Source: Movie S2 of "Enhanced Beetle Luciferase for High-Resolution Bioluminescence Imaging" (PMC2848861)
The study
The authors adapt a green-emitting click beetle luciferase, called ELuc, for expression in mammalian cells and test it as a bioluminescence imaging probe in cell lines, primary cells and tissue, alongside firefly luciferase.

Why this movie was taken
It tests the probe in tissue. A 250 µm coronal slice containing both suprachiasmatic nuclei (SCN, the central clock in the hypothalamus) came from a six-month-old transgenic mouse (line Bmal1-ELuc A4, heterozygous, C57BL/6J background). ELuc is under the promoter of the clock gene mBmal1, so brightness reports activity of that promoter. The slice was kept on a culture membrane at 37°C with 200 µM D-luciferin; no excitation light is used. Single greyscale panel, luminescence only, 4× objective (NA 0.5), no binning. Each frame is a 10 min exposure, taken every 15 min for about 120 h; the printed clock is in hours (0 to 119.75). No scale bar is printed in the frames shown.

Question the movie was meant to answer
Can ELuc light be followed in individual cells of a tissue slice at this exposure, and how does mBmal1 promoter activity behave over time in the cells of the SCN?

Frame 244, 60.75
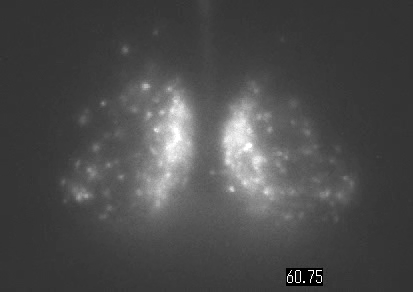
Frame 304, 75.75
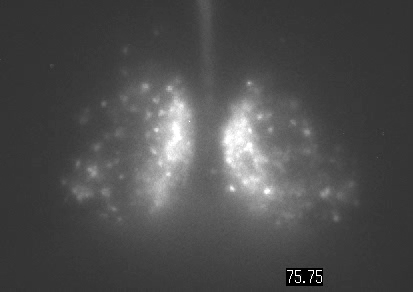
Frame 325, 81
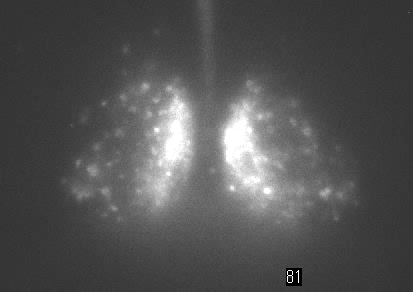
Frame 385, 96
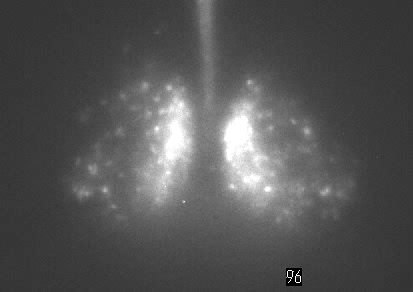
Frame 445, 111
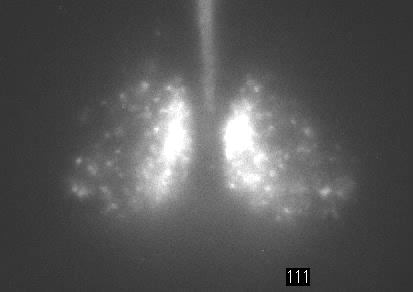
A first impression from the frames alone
The midline signal climbs like a staircase, with no clear fall between bursts. Frames: the band is nearly level between bursts (about 72 to 81 h and 98 to 103 h) and does not dip as the SCN does. On day one the medial groups halved about every 8 h and one cell about every 5 h. If the midline cells lost ELuc that fast, a rhythmic promoter should give falls, not plateaus. Inference: these cells may lose ELuc much more slowly, so the light integrates transcription, or a rising mean promoter level cancels each fall. This means reporter kinetics may differ by cell type, so light phase cannot be compared directly between tissues.

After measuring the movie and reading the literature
Midline light climbs in daily steps
In one brain slice, light along the midline slit between the two clock nuclei rises in three daily steps with flat pauses, which a daily rhythm on a steeply rising average can explain without the reporter lasting longer in those cells.

The experiment that would decide the cause, blocking protein synthesis in this slice or using a short-lived ELuc, was not done. What can be seen is one slice with three bursts and two pauses.

The band lies on the slit the authors label as the third ventricle, so lining cells are the likely source; no marker proves it. Its light rises fastest at about 64, 88 and 112 h, in 8 of 8 row blocks, and is nearly level around 75 and 101 h. At both pauses 13 of 13 band positions fall by less than 2%, 11 of them not at all; among SCN spots none of 176 stays under 1% and 5 stay under 3%. Dips of a few percent could be missed. It is unsaturated and not a display step, and its bursts trail two lateral SCN regions by roughly 8-10 h. Before 60 h the band is so faint that its apparent falls match the changes at off-band control positions, so I draw nothing from them.

The first reader inferred slower ELuc loss in these cells, or a rising mean that cancels each fall. The second suffices. The band brightens two- to almost five-fold a day, three SCN regions at most 1.44-fold. With an 8 h half-life and a daily rhythm on the rising mean, a fitted model falls 0% and 0.9% at the pauses. Across 176 SCN spots the fall depends on how fast the spot brightens (r = -0.69), hardly on how fast it dimmed on day one (r = -0.11); the five most step-like spots had dimmed with half-times of about 7-8 h.

Several measurements cut the other way. No SCN spot fully matches the band, and few brightened as fast, so the comparison is mainly extrapolation. Longer half-lives fit somewhat better (rms 0.51 at 48 h against 0.62 at 8 h). A simpler trend with the band's own rhythm would dip 8% at the second pause. Slower loss therefore stays possible, at about one in five.

The paper already gives native ELuc a half-life above 8 h and shows step-like SCN traces in Figure S5C, but its circles miss the band and it does not discuss it. Ependymal PER2::LUC rhythms and masking of rhythms by stable luciferase are known. New is the stepped rise itself, in one slice; why the mean rises is untested.

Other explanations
1. Slower ELuc loss in midline cells, so light nearly integrates transcription (about 0.2). For: near-zero slope minima, 11 of 13 band positions with no fall, slightly better residuals for long half-lives. Against: not required, and half-time did not predict falls among SCN spots (r = -0.11). My earlier counter-argument, that the band's day-one fall caps half-life near 13 h, is withdrawn because off-band controls change as much. 2. Display or camera artefact (under 0.03): unsaturated, local; the 81 h step is frame-wide and small. 3. Scattered SCN light (under 0.03 after 60 h): band slope peaks at 64, 88, 112 h follow those of two lateral SCN regions (54, 79-80, 101-103 h) by about 8-10 h, 3 of 3 bursts, and the band is sharply bounded. Before 60 h scatter cannot be excluded. 4. Asynchronous cells filling each other's troughs: can contribute; peaks agree along the band but single cells are unresolved. 5. Glial activation, more cells or better luciferin access raising the mean: would serve the best reading; untested.

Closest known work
Nearest: PMC2745382 (passages opened): PER2::LUC rhythms in third-ventricle ependyma of mediobasal hypothalamus slices, 11 of 12 slices, about 3 days, period 22.3 h. Same likely tissue; differs in reporter and region, and the passages report rhythms sustained about 3 days, no stepped rise. PMC3877077 (passages opened): stable luciferase almost completely masks frq rhythm in Neurospora. PMC5117186 (passages opened): FLuc half-life in cells runs from about 2 h to 2 days with luciferin concentration, and luciferin effects differ between fibroblasts and SCN. PMC6170461 (passages opened): Bmal1-ELuc SCN rhythms detrended; no ependyma or half-life passage found. PMC2848861 source: ELuc stability. Left as new: a stepped, more than ten-fold rise of Bmal1-ELuc light at the midline in one slice.

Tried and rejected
Day-one band fall as a cap on half-life: rejected after off-band controls. First template fit failed in one row block; its band numbers discarded for a check. Counterfactual of observed SCN rhythm on the band trend gave 6-7% falls, against my reading at face value; it takes the largest fall anywhere over 57-117 h including where the fitted trend flattens, so checks test each pause. Astrocyte steepest half-time (median 3.9 h, 44 cells) not used as a glial half-life: display floor, promoter and species differ. Searches found no report of such a staircase in openly licensed text.

